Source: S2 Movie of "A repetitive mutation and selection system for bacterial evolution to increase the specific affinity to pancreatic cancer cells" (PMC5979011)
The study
The author mutates E. coli and Bacillus subtilis with UV, then repeatedly discards bacteria that bind normal-type human pancreatic duct cells (HPDE) and keeps those that bind the pancreatic ductal adenocarcinoma line MIA PaCa-2. The resulting strains are compared with wild type in adhesion tests.

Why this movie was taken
B. subtilis is highly motile, so live movies were made to follow its contacts with cells. This one shows BSUV9c, a clone obtained after 9 cycles of UV and selection, added to cultured MIA PaCa-2 cells; companion movies show other pairings of bacteria and cells. Conditions are those of the adhesion assay, before any washing or fixation. Single panel, differential interference contrast (DIC), no fluorescence shown. Small rods are bacteria; the large cells are MIA PaCa-2. Two white asterisks were added by the author to mark places of interest. Recorded for 4 min, played at 12x; 121 frames, so roughly 2 s apart (calculated). No printed clock or scale bar.

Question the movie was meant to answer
How do the bacteria interact with the cells, where do contacts occur, and how long do they last?

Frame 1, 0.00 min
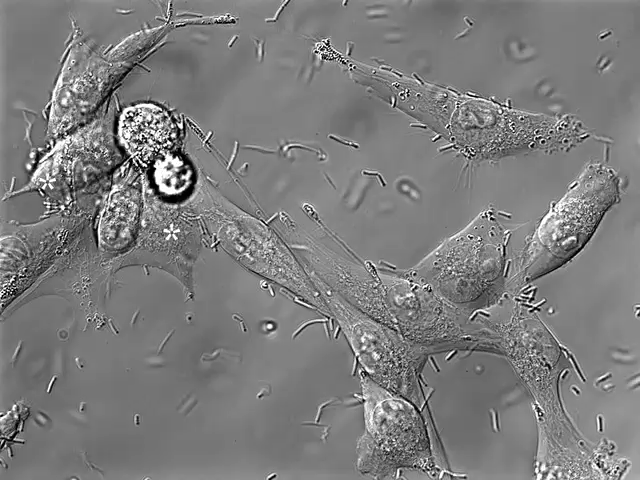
Two living systems meet here: MIA PaCa-2 carcinoma cells spread on the culture surface, and BSUV9c, a B. subtilis clone enriched over nine cycles for binding these cells and not HPDE cells. B. subtilis normally swims by rotating flagella, so it meets a cell by chance collision. Whether it stays depends on its wall and surface appendages holding against flagellar thrust and Brownian motion. UV mutates at random, so which surface property changed is unknown, and the movie tests the outcome: where rods touch, and whether they hold on or leave.

The cancer cells look mostly well spread, with elongated bodies, clear nuclei with nucleoli, granular cytoplasm and fine filopodia or retraction fibres. Two rounded cells sit on the cluster and could be mitotic, detaching or dying. Bacteria are already abundant around them. Rods line cell margins and processes, some side-on and some projecting by one pole, and small groups gather at cell borders near both asterisks. Rods joined end to end are probably sisters that have divided but not separated. Many others are over open substrate or blurred in the medium above, so a free population remains. One frame cannot separate a bound rod from a passing one, and some rods may simply rest on the substrate; persistence over the next minutes will decide.

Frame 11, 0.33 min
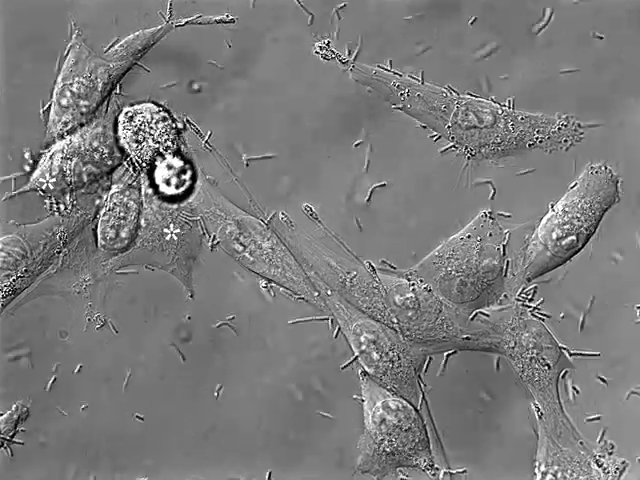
Two populations now separate by behaviour. Many rods on the MIA PaCa-2 cells are held: the cluster beside the lower asterisk keeps its arrangement for 20 s, and rods stay along the isolated spindle cell and at the junction on the far side of the network. Over open substrate, most free rods and chains are in new places within seconds, consistent with swimming, drift and Brownian motion. This supports real attachment for the persistent rods, although 20 s is too short to call it stable.

Held rods are not all rigid. One projecting from the thin cell margin keeps its base but folds down flat against the edge, suggesting a tether at one pole that lets the body pivot. At the central cell's edge a long chain stands out from the same base at the start, after about 12 s and again at 20 s, and is not seen projecting in between. It may be one anchored chain swinging in against the margin and out again, or separate short visits; frames 2 s apart do not decide. The carcinoma cells barely change shape, so the bacteria account for nearly all the movement.

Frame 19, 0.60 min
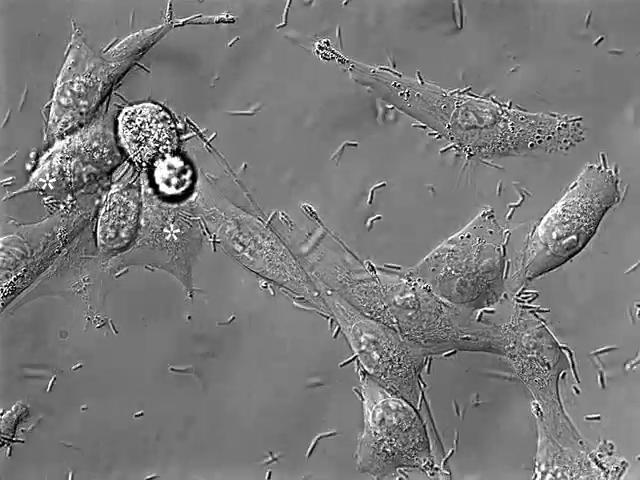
BSUV9c contacts on the carcinoma cells are outlasting the turnover of free bacteria around them. The group beside the lower asterisk and many rods along the spindle cell's margins have now held their places for about 36 s, while most rods over open substrate are repeatedly replaced. This strengthens the case for adhesion, though not for irreversible binding. It is not exclusive to the cells: a few single rods over bare substrate, one near the far network cell and one beside the long thin process, also keep a fixed spot while their bodies point a new way in almost every frame, so the surface itself can tether them.

Attachment leaves some bacteria mobile. On the far side of the network, a chain that projected outward from a cell edge now trails along that edge, its near end apparently still held. A hinge at a septum between unseparated sisters, or a local anchor, could allow this, with flow, thrust or Brownian motion turning the free part. At the central cell, the projecting chain is replaced within seconds by one lying along the margin; it may have swung in, but its identity is uncertain.

Other visits near the rounded cells last only seconds, and blurred rods over cell bodies are probably passing above them. The carcinoma cells show no clear response.

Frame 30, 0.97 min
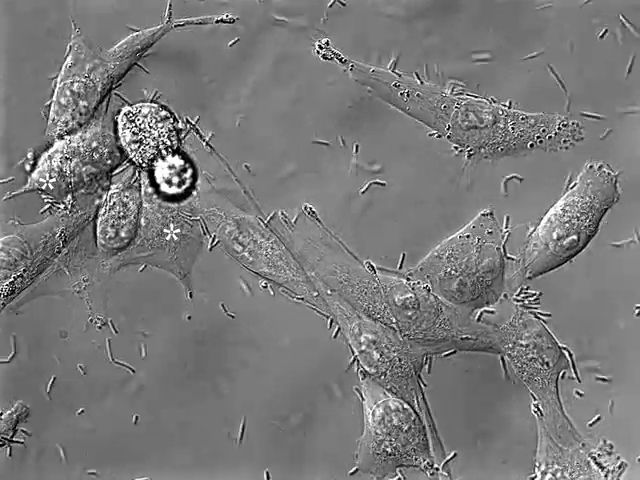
BSUV9c attachment is proving both flexible and reversible. Beside the pointed cell, a chain lying along the margin bends near its middle at about 0.80 min, and its lower segment then projects outward while the upper part stays put. This supports a hinge at a septum between unseparated sisters. On the thin margin near the lower asterisk, a rod lying side-on stands up on a pole and then settles at an angle for some 18 s. If it is the same bacterium, a polar anchor has outlasted its side contact.

Other bonds fail: the spindle cell loses rods from its lower margin, including one that stayed most of the interval, so that margin is turning over. The junction group persists and gains a rod or two near the end.

Over bare substrate, a bent chain between the cells keeps roughly its place while shifting pose, and a few single rods also stay, so staying put alone does not prove cancer-cell-specific binding. The carcinoma cells remain essentially unchanged.

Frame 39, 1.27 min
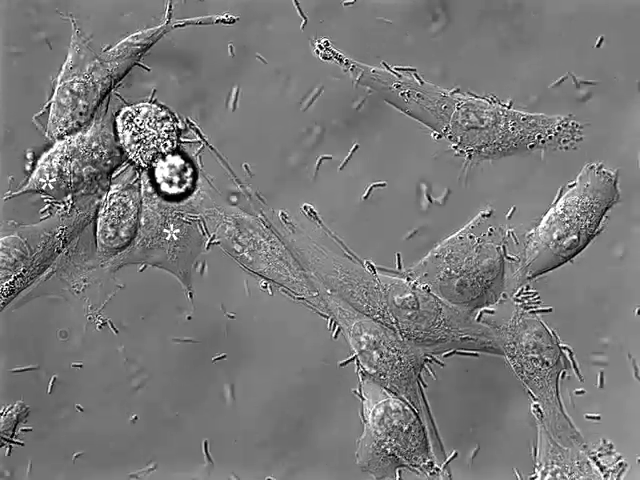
BSUV9c is settling into a durable attached set with continuing exchange around it. The groups beside the lower asterisk and at the far junction keep their main arrangement, now about 76 s after the start. A short row along the underside of the central network also holds through this interval, while free chains over the substrate repeatedly vanish. Such persistence probably reflects several bonds sharing the load, or rods wedged into cell borders; DIC cannot distinguish these.

Single contacts can also be long. A rod that has crossed the long thin process since the first frame changes angle over several seconds and is lost at about 1.23 min, after some 72 s, and the hinged chain beside the pointed cell keeps projecting throughout. Exposed contacts are therefore reversible rather than necessarily brief. On the upper rounded cell, a projecting chain holds for some 12 s before its outer portion appears to bend, consistent with another hinge. The spindle cell and network's lower edge show rods in new positions, so recruitment or local rearrangement accompanies loss.

The bent chain over bare substrate also persists, so nonspecific adhesion remains possible. The carcinoma cells show no clear response.

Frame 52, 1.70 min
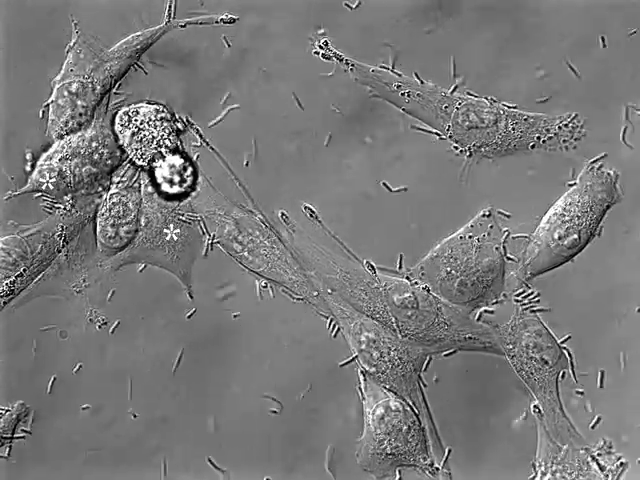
BSUV9c's holdfast on bare substrate turns out to be a rotating tether. The bent chain between the cells lay in a few fixed poses until about 1.27 min; from 1.30 min it swings to a new direction in every frame while one end keeps returning to the same spot. Successive swings go the same way, advancing by about 100° between frames, whereas random pivoting would scatter both ways. This fits a flagellum stuck to the surface with its motor turning the body, although at 2 s per frame whole turns could be missed, so the true speed and sense are unknown. Long holding by one anchor is thus not specific to the cancer cells.

On those cells, groups by both asterisks and at the far junction still hold after about 100 s. Exposed contacts turn over: a rod across the long thin process stays roughly 15 s, then is gone. The row beneath the central network has also thinned, so it was less durable than it seemed. Rods have meanwhile appeared along the spindle cell's margins. The carcinoma cells show no clear response.

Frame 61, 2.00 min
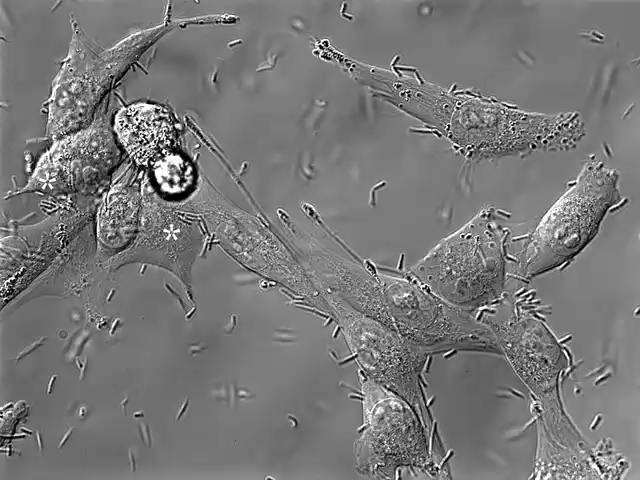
BSUV9c is accumulating at existing contact sites while individual anchors still allow movement. The groups beside the lower asterisk and at the far junction have persisted for about two minutes; the junction stack stays largely parallel, with its outer rods splaying by the end. Rods also appear along the network's lower edge and the sides of the lower central cell. Sheltered margins may favour capture, or earlier arrivals may help hold later ones; division is too slow to explain this.

Beside the long thin process, a single rod points a new way in almost every frame yet keeps one spot, as it has since the start. That spot lies on bare substrate, so this is a surface tether, even when the body comes to rest against the process. The long chain on the far network cell swings outward once and folds back, still on its anchor after two minutes. The bare-substrate chain keeps turning in the same sense. Adhesion therefore looks durable for groups, and single anchors can be both flexible and long-lived. The carcinoma cells show no clear response.

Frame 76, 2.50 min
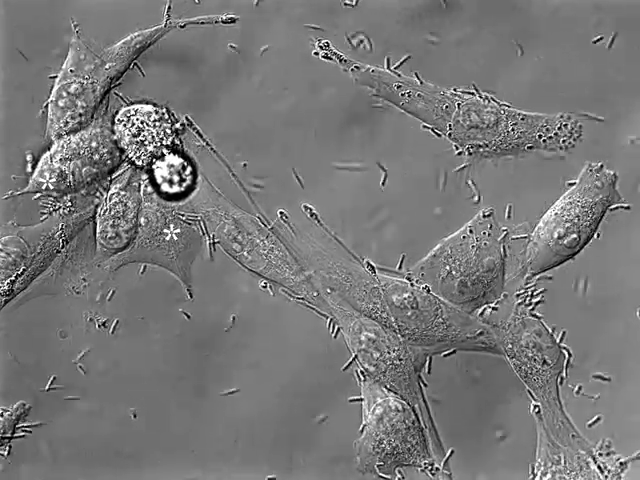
BSUV9c is now recruiting most clearly into one pocket between carcinoma cells. Beside the upper asterisk, the compact bundle gains rods within about 10 s and keeps spreading, ending as a larger, splayed group. Local crowding and contact with held neighbours, as well as the cell surfaces, could trap arrivals, so growth here need not mean that each rod binds a cancer cell directly. The lower-asterisk group holds through 150 s almost unchanged, and the far-junction group persists while its rods fan out and rearrange.

Exposed sites keep exchanging. The sides of the lower central cell have fewer rods, so part of that earlier accumulation was transient, although one rod there keeps projecting. On the pointed cell, the outer segment that had projected for about 96 s no longer stands out from the margin.

Single tethers on bare substrate persist. Just off the thin margin's tip, a rod that had been lying one way stands up and then lies down the other way on the same spot, which fits an anchor at one pole. The rod beside the long thin process is still there, seen almost end-on at the close, and the bent chain is still turning about its anchor. The carcinoma cells show no clear response.

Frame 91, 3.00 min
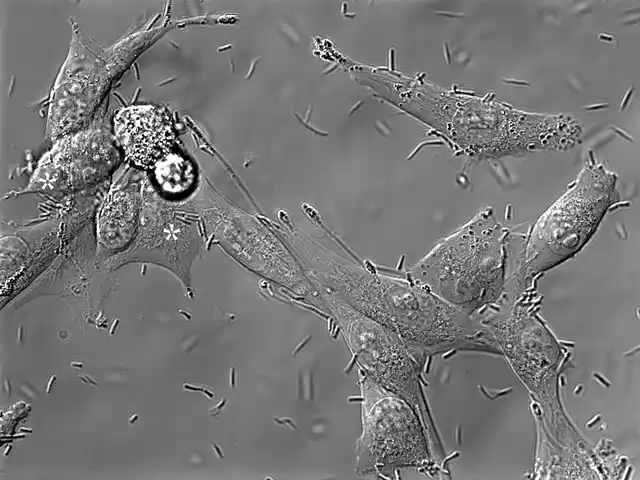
BSUV9c groups are holding as collectives while their members rearrange. Beside the upper asterisk, the splayed rods draw into a tighter, more parallel bundle within about 14 s, then shift again without the group leaving. Some of the growth I reported earlier may therefore have been fanning rather than recruitment. The far-junction group likewise ends more compact. Several polar anchors packed together would allow this, with neighbours confining each other's swing. The lower-asterisk group keeps its main arrangement through 180 s.

New contacts still form. A bent chain appears between the upper rounded cell and the long thin process, stays for some 16 s, and ends against the process, while another projects from the spindle cell's lower margin. Near that cell's narrow tip, the rods that formed a V are lost by about 2.73 min, and one straight rod stands at almost the same place from then to the end. The site may simply hold well, or one member of the V may have stayed.

On bare substrate, the turning chain leaves its anchor just after 2.83 min, so that nonspecific tether was long-lived but reversible; other single rods there stay. The carcinoma cells show no clear response.

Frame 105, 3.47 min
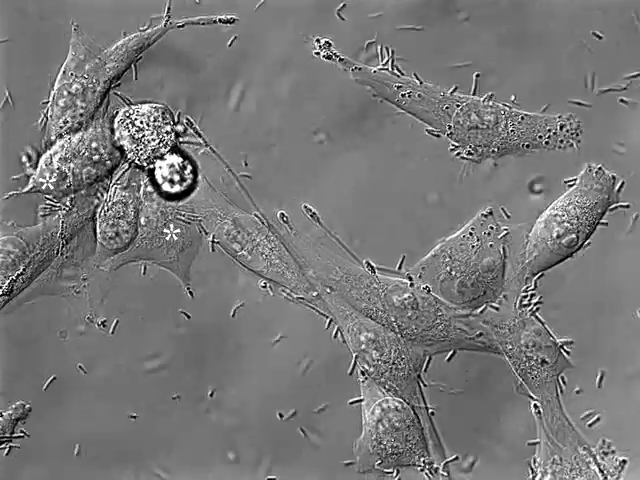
BSUV9c's contacts on the isolated spindle cell are a few persistent singles with visitors around them. One rod standing on the upper margin near the narrow tip keeps its base through the whole 28 s. A looped chain hovers beside it for some seconds and several rods crowd around it only in the last frame, so these are probably passing bacteria rather than a new cluster. Nearer the cell body, a chain begins to project at about 3.20 min and keeps its base while its angle changes. The chain on the lower margin is lost within about 12 s.

Long-held contacts also break. On the far cell, the long chain that had stayed on one anchor since the start, for just over three minutes, lets go at about 3.07 min, while short rods remain fanned at that edge. Beside the lower asterisk, one rod of a parallel pair leaves at about 3.03 min, and a rod bridging the pointed cell and its neighbour goes at 3.37 min after some 100 s. The groups by both asterisks and at the far junction nevertheless persist at 208 s, so a group can outlast its members.

A few single rods also remain on bare substrate, so cancer-cell specificity is still unproven. The carcinoma cells show no clear response.

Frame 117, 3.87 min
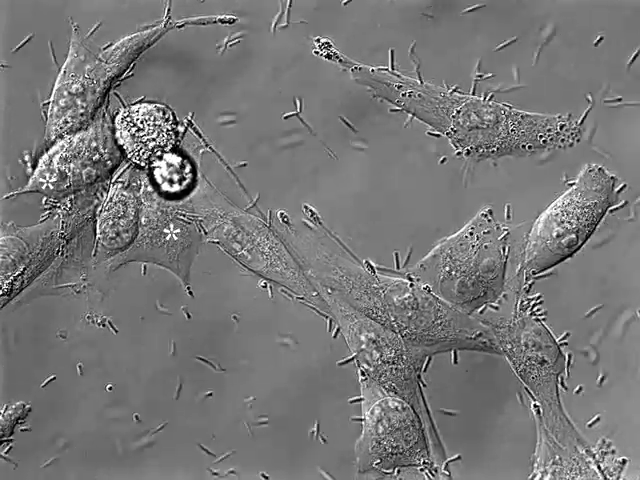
BSUV9c nears the end of the recording with durable groups and a mixture of lasting and fleeting single contacts. On the spindle cell, the rods crowded near the narrow tip at the previous step are gone in the next frame, which confirms passers-by, and the standing rod there holds its base for all 24 s. Closer to the cell body, a projecting rod keeps its base for the whole interval while its body tilts back and forth and its outer end bends, fitting a polar anchor plus a hinge between sisters. The cell's broad end gains and loses projecting rods within seconds. On the far cell, a chain arrives at about 3.57 min and alternates between projecting and lying along the margin, so side contact does not secure it.

The groups by both asterisks and at the far junction persist at 232 s, probably sharing load among many contacts or held in cell borders, although the lower-asterisk group loses a crossing rod in the last frame. Some single rods also stay on bare substrate, so specificity needs comparison with wild type and HPDE. The carcinoma cells show no clear response over these four minutes.

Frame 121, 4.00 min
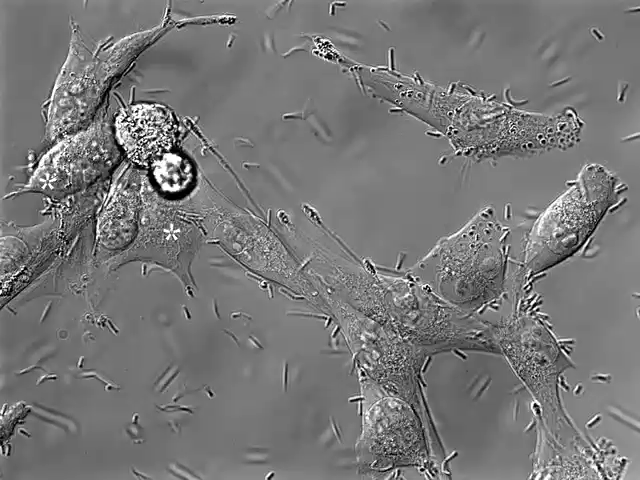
BSUV9c keeps its grouped contacts to the end of the recording: bundles beside both asterisks and at the far junction remain at 240 s, their outer rods still shifting. Exposed single contacts can last as long. One rod projecting from the thin margin near the lower asterisk holds throughout this interval, and a rod has sat on that same base since the first frame. The spindle cell keeps the rod standing near its narrow tip, now held for over 70 s. Elsewhere exchange continues: the bent, hinged chain nearer that cell's body no longer projects and appears to have folded down along the margin, and the lower central cell loses a side rod.

Bare substrate holds bacteria too: one rod just off the thin margin's tip stays put, and others turn about fixed spots as they have for four minutes, fitting tethers. The sudden abundance of faint free rods at the end is probably partly image compression, not an influx.

BSUV9c contacts thus range from seconds to the whole recording, in groups and as singles; margins and cell borders hold the groups. The carcinoma cells show no clear response, and selectivity remains untested here.

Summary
BSUV9c bacteria reach MIA PaCa-2 cells from a large free population, and their contacts range from seconds to the whole recording. From 0 min, rods line margins and cell borders. Groups beside both asterisks and at the far junction are present at every stage to 4.00 min, while most free rods are replaced within seconds. Members still move: the far-junction stack is neat at 0.97, fans out near 2.4 and is tighter at 3.00 min. The upper-asterisk bundle splays near 2.5 min, then compacts. Members also leave, as one of a pair beside the lower asterisk does at about 3.03 min.

Single rods and chains pivot, bend or leave, fitting local tethers and flexible joints between unseparated sisters. Some hold for minutes: a chain trails from the far cell for about 184 s, and one rod stands near the spindle cell's tip from about 2.75 min to the end. Bare substrate tethers bacteria too. A bent chain there turns about one spot, advancing about 100° between frames in the same sense, from 1.30 to 2.83 min, then leaves; other rods turn in place for all four minutes. Grouped rods probably last because several bonds, neighbours or cell borders restrain them. The carcinoma cells show no clear response.

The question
The movie answers this partly. Contacts occur mainly at cell margins, processes and borders between cells, side-on or by one pole; rods over cell bodies are hard to assign to a depth. Durations range from about 2–4 s, the sampling limit, through 12–24 s for some singles and 72–184 s for others, to the full 240 s for groups (0.00, 0.97, 2.00, 3.00 and 4.00 min) and for a single rod position on the thin margin near the lower asterisk. These are minimum times for contacts already present at the start, and group persistence does not prove that each member stayed. Attachment is therefore real but often reversible. Bonding molecules, selectivity and the effect of selection remain unanswered, because rods also hold to bare substrate for the whole movie and no wild-type or HPDE comparison is shown in it; such a comparison would have to allow for differences in bacterial density.

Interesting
1. Tethered bacteria turn on bare substrate, and rods pivot on cells. The bent chain's steady same-way turning points to a working flagellar motor with its filament stuck down. B. subtilis has about 26 flagella spread over the body and characteristically none at the poles (PMC12327844), which fits a substrate rod that turns about its middle; a polar pivot would need another adhesin, or a filament rooted near the end. I am confident of the turning, and fairly confident but not certain that a motor drives it. Faster imaging with labelled flagella, plus flagellin-less and motor-dead mutants, would test this.

2. Groups persist although individual members come and go, while some exposed singles last just as long. Neighbours may cooperate, borders may offer shelter and more binding sites, or residence times may simply be broad everywhere. I am unsure that grouping itself lengthens contact. Mixing differently labelled bacteria at several densities, with tracking and controlled flow, would measure individual residence times inside and outside groups.

3. Many bacteria are in short chains that bend near their middle. In B. subtilis, LytF, CwlS and LytE are the main hydrolases that separate sisters (PMC10653849), so altered separation could add contacts per chain. Chaining is clear; a link to UV selection is speculative. Chain lengths and adhesion should be compared with wild type, with sequencing and restoration of any separation defect.

